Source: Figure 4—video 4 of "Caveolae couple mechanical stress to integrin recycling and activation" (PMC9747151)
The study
The authors compare mouse embryonic fibroblasts with and without caveolin-1, a core protein of the small plasma membrane invaginations called caveolae. They ask how caveolae and integrins, the receptors linking the extracellular matrix to the cytoskeleton, work together when cells are mechanically stressed. One way they change membrane tension is to dilute the culture medium with water (hypoosmotic treatment).

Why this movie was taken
It shows a wild type (Cav1WT) fibroblast before hypoosmotic treatment, as the "before" recording for a paired movie of the same cell in diluted medium. The cell is transfected with β1-integrin fused to GFP (green). Imaging is by TIRF microscopy (100x objective, 488 nm excitation, nominal depth 100 nm), so signal comes from β1-integrin at or very near the membrane facing the coverslip. Single panel, 164 by 164 pixels, no printed clock or scale bar. The methods give 300 ms per frame, but many frames in this file are repeats, so the time per file frame is uncertain.

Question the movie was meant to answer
How does the β1-integrin-GFP signal in the TIRF plane behave over time in a wild type cell in the absence of osmotic challenge?

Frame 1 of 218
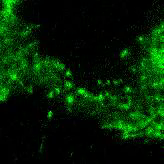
This fibroblast grips its substrate through β1-integrin, a transmembrane receptor that pairs with an α subunit, binds extracellular matrix outside and couples through adaptors such as talin to actin inside. Engaged integrins cluster into adhesions, while others diffuse in the membrane or are endocytosed and recycled within minutes, as known from other work. Caveolae, built with caveolin-1, can flatten to buffer membrane tension, and the study asks how that reservoir and integrins work together under mechanical stress. Here the wild type cell is in undiluted medium, so this recording sets the resting behaviour against which its response to swelling will be judged.

At the start, β1-integrin-GFP is unevenly distributed along the ventral membrane: two broad, integrin-rich regions are joined by a narrower, dimmer bridge, with discrete puncta in and beside it. Elongated patches near one margin of the larger lamella-like region could be adhesions, whereas the round puncta could be small clusters, endocytic or recycling vesicles, or membrane remnants on the substrate; one frame cannot separate these. The dark areas hold no detectable integrin within the TIRF depth, so they may be cell-free or covered by membrane lifted off the glass. Whether the two regions belong to one cell is also unclear from this crop.

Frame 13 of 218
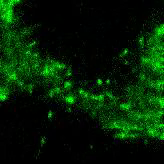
The ventral membrane keeps its overall integrin layout over this short interval, with no visible advance or retraction of the cell edges. Several β1-integrin-GFP puncta along the bridge, the pair just beside it and the isolated spots outside the broad regions stay in place. They therefore behave like tethered clusters or substrate-bound remnants rather than vesicles in directed transport. The elongated patches at the lower margin of the larger region also persist along the same edge, which supports the adhesion reading without proving it.

Finer detail is less stable. One punctum between the bridge and the larger region fades early and is not clearly recovered, so that cluster may have dispersed, been internalised or moved out of the TIRF depth. A nearby patch dims and then reappears, so its dimming cannot be read as integrin loss. Diffusing receptors, small membrane-height changes and noise probably all contribute to such fluctuations, and repeated frames leave few independent time points here.

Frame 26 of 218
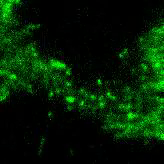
The resting cell keeps its integrin-bearing contact area in place while β1-integrin redistributes within it. The cell edges and the bridge hold their positions, and the strongest bridge punctum persists throughout, so at least that cluster looks stably tethered. Its neighbour on the bridge does not: a punctum almost as strong at the start of the recording loses about half its signal and is barely distinct by the end.

Other sites change. Inside the larger lamella-like region, a β1-integrin patch becomes distinct partway through the interval and is a compact spot by the end, while the patch just above it dims. An integrin-rich patch near the upper margin of the other region also strengthens. Local clustering, vesicle arrival or closer membrane apposition to the glass could each raise the signal, and β1-integrin-GFP alone cannot tell them apart.

One of the paired puncta beside the bridge is no longer distinct in the last image, which is too brief a loss to show that the site has gone. The elongated lower-margin patches also lose definition, which weakens their reading as mature adhesions, although the integrin-rich margin itself remains. Without any osmotic challenge, then, local turnover or height fluctuation is already part of the baseline.

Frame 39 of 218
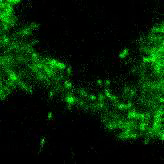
Β1-integrin keeps reorganising within a stationary footprint, with the cell margins and the strongest bridge punctum still in place. In the larger lamella-like region, the compact spot noted earlier extends toward the interior, becoming a short bar in the later part of the interval and remaining one at its end. The patch just above it strengthens and then partly dims. The bar could reflect integrin recruitment beside an existing cluster, or the neighbouring membrane settling closer to the glass; growth of an adhesion is possible, but no adaptor or actin marker tests it. In the other region, the compact upper-margin patch gives way to a broader, patchier distribution, and a thin, straight oblique band becomes distinct along the lower margin, running outward from a strong round patch. It could be a slender adhesion, or a fold or fibre of membrane held close to the glass.

Beside the bridge, the missing member of the paired puncta reappears at its former site. Return to the same place suggests a persistent site whose signal fluctuates. The isolated spots outside the broad regions also stay fixed, as expected for tethered membrane or remnants.

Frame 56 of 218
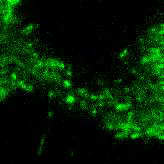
The cell exchanges one β1-integrin-rich site for another within a contact area whose edges do not move. In the larger lamella-like region, the short bar breaks into separate spots, then thins to a faint remnant by the end. This weakens the idea that it was a growing adhesion and suits a transient cluster or a brief close approach of the membrane. The patch just above it instead strengthens by mid-interval and stays compact and strong. Because neighbours change in opposite directions here, bleaching or focus drift across the field cannot explain both. Integrins might pass from one site to the other, but no transfer is visible, and independent clustering, trafficking or local height changes fit equally well. In the smaller region, the oblique lower-margin band persists and strengthens while the round patch at its inner end weakens, another local change that needs no shift of the cell edge.

Beside the bridge, the paired puncta fade one after the other, and neither is distinct at the end; given their earlier return, this need not mean loss. The strongest bridge punctum persists, so stable and labile integrin sites coexist in the unstressed cell.

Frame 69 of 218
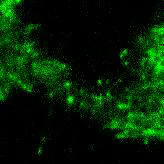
The unstressed cell again concentrates β1-integrin at a site it had seemed to vacate. In the larger lamella-like region, a band extends inward from the faint remnant of the bar, then shortens to a clumped patch and ends diffuse. This revises my idea of a one-off transient cluster: the site recurs, perhaps through renewed clustering or closer membrane apposition. The band's straight edges follow compression blocks, so its shape says little about adhesion architecture. The patch above it persists but weakens, so the opposite changes I described earlier do not hold as a lasting exchange.

Beside the bridge, small puncta return where the earlier pair faded, and one stays distinct, supporting persistent sites with variable signal. The strongest bridge punctum and the cell edges remain in place. Outside the broad regions, however, one small spot nearly vanishes and a thin streak breaks up. If these are substrate remnants, noise and compression probably contribute to the flicker within the cell too.

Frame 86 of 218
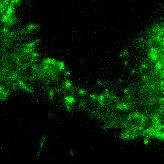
The resting fibroblast shifts β1-integrin between sites, with no clear movement of its overall footprint. In the smaller region, the diffuse signal of the lobe beside the bridge concentrates along its upper margin, patchily at first and most clearly at the end. That could be clustering at the margin or closer apposition to the glass there. In the larger region, the patch above the former bar strengthens early, then becomes weaker and more diffuse. The part of the lower margin nearest the bridge also dims, while signal stays strong farther along; its faint outline remains, so I do not read this as retraction.

The strongest bridge punctum persists and gains a short tail from mid-interval, and a neighbouring spot becomes distinct late. Tail growth could be local recruitment or a second cluster alongside. The paired puncta fade gradually to near-background. Outside the broad regions, the broken streak reappears in place, so its earlier break-up was probably detection flicker, favouring a fixed remnant or tethered membrane.

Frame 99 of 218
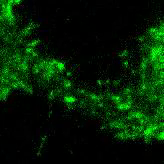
The unstressed cell again enriches β1-integrin at sites it has used before. In the larger region, the former bar re-forms from diffuse signal early in the interval and is clearest later, before weakening. The patch above it becomes compact and strong over the same period and joins a smaller spot on its bridge side. As the two sites now rise together, they do not simply exchange integrin; shared membrane settling toward the glass or parallel clustering could explain this.

The strongest bridge punctum loses its tail early and ends as a short bar, while the neighbouring spot fades, so both additions were short-lived around a persistent site. In the smaller region, the lobe's marginal signal narrows to its bridge-side corner. Elongated patches projecting from that region's upper margin persist, as adhesions or small protrusions might. Faint puncta also return beside the bridge, and the footprint does not clearly move.

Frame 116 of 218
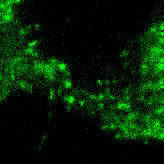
The resting cell spreads β1-integrin more evenly along the lower margin of its larger region while retaining one compact site above it. The former bar shrinks, briefly brightens again and ends diffuse, whereas the patch above stays strong as its bridge-side spot fades. Having risen together before, the two sites now diverge, so a shared settling of the membrane cannot explain their whole behaviour; local integrin turnover or separate height changes remain possible. The bridge-side lower margin, dim earlier, regains signal by mid-interval, which supports reading its dimming as something other than retraction. In the smaller region, the straight oblique band along the lower margin, sharp early in the interval, breaks up and ends as faint patches although the margin behind it stays put. An adhesion or held fold that lets go locally could do this, as could integrin leaving it.

On the bridge, the strongest punctum rounds up from a short bar without leaving its site. A small spot beside it becomes distinct late, and another toward the smaller region strengthens. These could be clusters gaining integrin or vesicles docking near the membrane, but no arrival is visible. The overall footprint does not clearly move, so the unstressed cell continues to vary integrin signal within a largely fixed contact area.

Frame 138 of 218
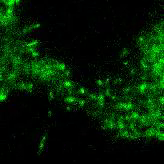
The unstressed cell concentrates β1-integrin at one site it has used before and at another that is new, while its contact area stays put. On the bridge, a punctum becomes distinct late in the interval and lasts to its end, at the place where a strong one stood at the start of the recording; something at that spot probably favours clustering or close membrane contact. In the larger region, a focus near the upper bridge-side flank appears at about the same time, roughly doubling its signal, briefly broadens into a band and ends compact. Clustering, vesicle docking or closer membrane apposition could produce either.

The lower margin of that region first gathers integrin into bands, then breaks into separate patches, so the even spread described last time was temporary. The compact site above it persists but ends slightly weaker. The strongest bridge punctum dims, recovers and elongates again, so its earlier rounding was not lasting maturation.

At the smaller region's upper margin, separate spots resolve early into a thin, outward-pointing streak that persists, as an integrin-bearing protrusion, retraction fibre or slender adhesion might. The isolated streak beyond the cell strengthens late, and a small spot near it that had almost vanished briefly returns, arguing against steady bleaching there.

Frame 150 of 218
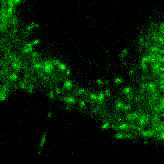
The unstressed cell disperses one β1-integrin concentration in its larger region while others form nearby, all within an essentially fixed contact area. The strong focus on the bridge-side flank becomes diffuse early, partly recovers and ends as a weaker spot farther inward. Meanwhile, a punctum emerges between it and the bridge, where one had been distinct at the start of the recording, and persists to the end of the interval; another above that becomes compact later. Integrin could be redistributing laterally, but no spot can be followed from one site to the next, so separate clustering, trafficking or changes in membrane height are equally plausible. Return to a former position favours a fixed feature of the membrane or substrate at the inner site.

An elongated patch below these sites shrinks toward the bridge, and the lower margin ends with several short, elongated patches. These resemble small adhesions, although block compression makes their straight outlines unreliable. In the smaller region, the broad lobe signal resolves into discrete spots. Its outer streak fades and fragments, so it was less stable than I described earlier. The main bridge sites remain, as does the isolated streak.

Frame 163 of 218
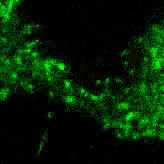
The unstressed cell moves its β1-integrin enrichment away from the newest puncta and toward the lower part of its larger region, without clearly shifting its edges. The two puncta that formed on the bridge side both weaken by mid-interval. The inner one briefly recovers, but both end faint, so my description of the inner one as persistent held only for that interval. Meanwhile a dim patch just above the lower margin becomes strong by mid-interval and stays so, ending curved around a darker spot. The patch between it and the puncta splits, then condenses into one compact site. Local clustering or closer membrane apposition could explain these gains; no spot is seen travelling between sites.

The short patches along the lower margin lose definition and become more diffuse, again weakening their reading as mature adhesions. Higher in the same region, signal gathers into a broad concentration late. In the smaller region, the lobe's bridge-side corner spot strengthens and ends joined to its neighbour by an arc. The main bridge sites remain.

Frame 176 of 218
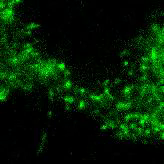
The unstressed cell regathers β1-integrin at sites it has used before, on the bridge and in the adjoining part of the larger region, without clearly moving its edges. A punctum returns at the bridge's lower edge by mid-interval and strengthens beyond its earlier levels, while another re-forms on the larger region's bridge-side flank where one had just faded. Both last to the end, which suits renewed clustering, vesicle docking or closer membrane apposition at favoured places; no arriving spot is visible. By contrast, a spot above the flank brightens, then fades, so these sites differ in lifetime. The bridge punctum that was strongest early in the recording falls to about half its signal and largely recovers in place, while the bar-shaped site beside it strengthens and overtakes it. Even the cell's steadiest cluster therefore fluctuates at rest.

Lower in the larger region, the curved patch loses its strong head and becomes a thin band, while small spots partly fill the dark area it enclosed. Integrin may have entered that area, or the membrane may have settled closer to the glass. In the smaller region, the arc dissolves into a broad concentration, leaving the corner spot distinct, so their joining was transient.

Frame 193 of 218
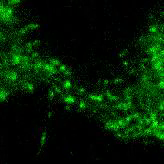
The unstressed cell loses one recent β1-integrin cluster and builds another while its contact area stays in place. The punctum on the larger region's bridge-side flank is briefly joined by a second spot, then both turn diffuse, so the first lasted only a little beyond the previous interval. The punctum at the bridge's lower edge persists, and a nearby bar-shaped bridge site weakens late but recovers in place.

The clearest gain lies well inside the smaller region, where a round β1-integrin patch strengthens by about a third and ends compact. Clustering or local settling of the membrane could raise it. In that region's lobe, the broad signal gathers into an arc along the upper margin, then resolves into spots, while a spot at the lower margin becomes distinct late.

Lower in the larger region, the thin band breaks up early into diffuse signal and small spots. By the end, integrin forms an oblique band from the bridge-side margin, bordering a dark patch that reopens where the earlier gap lay. A gap recurring in one place suits membrane repeatedly lifting from the glass there, or a structure that excludes integrin. Some sites gain as others fade, so uniform bleaching or focus drift cannot explain the pattern.

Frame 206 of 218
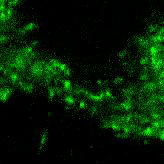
The unstressed cell replaces the oblique β1-integrin band in its larger region with scattered compact sites, again without clearly moving its edges. The band turns diffuse early and signal partly fills the dark patch it bordered, which remains dimmer than its surroundings. Re-entry of integrin or membrane settling back toward the glass fits equally well. By the end, separate spots lie along the lower margin. Above them, the region's long-lived patch, diffuse at first, condenses into a short bar by mid-interval, then shrinks to one weaker spot at the same place, so a persistent site can change outline quickly.

Inside the smaller region, the round patch that had been building reaches its peak early, then loses about two-fifths of its signal by the end. Its rise and fall without any edge movement suit a transient cluster or a brief close approach of the membrane. In the lobe, spots blur into broader signal, with integrin again lining its upper bridge-side margin.

The bar-shaped bridge site dims and spreads early, recovers in place and ends linked to its neighbour by a curved line. This second dip and return strengthens the case for a persistent site with variable signal. The strongest bridge punctum and the one at the lower edge remain.

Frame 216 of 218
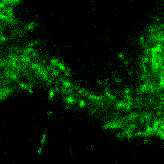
The unstressed cell regathers β1-integrin along the lower margin of its larger region, still without clearly moving its edges. Separate spots near the margin's bridge-side tip give way to an elongated patch by mid-interval, which broadens but persists; farther along, a compact patch becomes a band. Either could be a small adhesion, but similar patches have dissolved before and no adaptor marker tests this. Just above, the flank spot spreads into a hook and ends as a compact spot beside a faint column.

On the bridge, the curved link breaks and the bar-shaped site weakens, so that joining was transient, while the punctum at the lower edge remains. In the smaller region, the broad lobe signal resolves partly into an oblique band.

Near the recording's end, the resting pattern is thus local, often reversible variation around some persistent sites. Across the contact area, β1-integrin-GFP has fallen only slightly, by about 8% from the start, as modest bleaching would produce, though a small loss from the membrane cannot be excluded. Integrin turnover, membrane-height changes and detection noise probably all contribute to the local changes, and TIRF signal alone cannot apportion them.

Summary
Β1-integrin pairs with an α subunit to link matrix to actin through adaptors such as talin. In this unstressed wild type fibroblast, two integrin-rich ventral regions joined by a dim bridge keep the same footprint from frame 1 to 216, while integrin signal inside them keeps rearranging and the total falls by only about 8%. The main bridge punctum stays in place throughout but halves and largely recovers around frame 172; a compact patch in the larger region also persists. Other sites come and go: in the larger region a short bar forms by frame 39, fades by 56, and recurs near 60, 95 and 163; in the smaller region a straight oblique band is distinct from about 35 to 103, and a round patch builds from 176, peaks near 198 and fades by 206. A dark gap opens near the larger region's lower margin around 163 and again at the same place around 193, then only partly fills. Sites more than a few punctum widths apart vary independently, so uniform bleaching or focus drift cannot explain the pattern. The file holds only 51 distinct images; at 300 ms each they span about 15 s. Focal adhesions in other fibroblasts assemble and disassemble over minutes (PMC3136503), so these changes are too quick for their whole life cycle.

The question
Without osmotic challenge, β1-integrin-GFP stays in the same broad ventral regions and fluctuates locally, with a slight overall decline that modest bleaching could explain. Frames 1, 56, 116, 163 and 216 show the stable footprint; frames 39, 56, 163, 172 and 193–206 show sites that change or recur. The fluctuations are brief: much of the variation is gone by the next distinct image, and little remains after about five (1.5 s if 300 ms is right). The descriptive answer is therefore clear, but detection noise and compression form part of the flicker, and TIRF signal cannot separate integrin number from membrane height. One cropped cell cannot establish typical wild type behaviour. The paired recording in diluted medium also shows brief local fluctuations of similar relative size, so flicker alone does not distinguish the unstressed state; the role of caveolin-1 requires knockout recordings.

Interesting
1. Some sites are reused. A bridge punctum strong at frame 1 is gone by 116 and back by 138; one at the bridge's lower edge is distinct at 112, indistinct at 163 and strong at 216; a flank punctum is distinct at 1, 95, 150 and 176. Matrix anchors or trafficking hotspots could do this. Confidence is moderate for recurrence, low for cause. Raw unrepeated frames, with talin or paxillin and clathrin markers, would test it.

2. The recurring dark gap near the larger region's lower margin (frames 163 and 193) could be membrane lifting from the glass or integrin being excluded. Return to one place favours a fixed feature. Confidence is low to moderate. A second membrane dye in TIRF, or interference reflection microscopy, would separate these: lifting should dim both signals.

3. Integrin-positive structures outside the broad regions behave differently. The streak ends stronger than it began. The spot near the larger region declines to about half by 86, partly returns near 129 and is weakest at the end, while the spot below the bridge almost vanishes from 69 to 108 and then partly returns. They could be retraction fibres, tethered membrane or shed remnants; bleaching alone would not make spots return. Confidence is moderate that they differ, low on identity. A membrane dye, photobleaching recovery and wider-field imaging would test continuity with the cell.

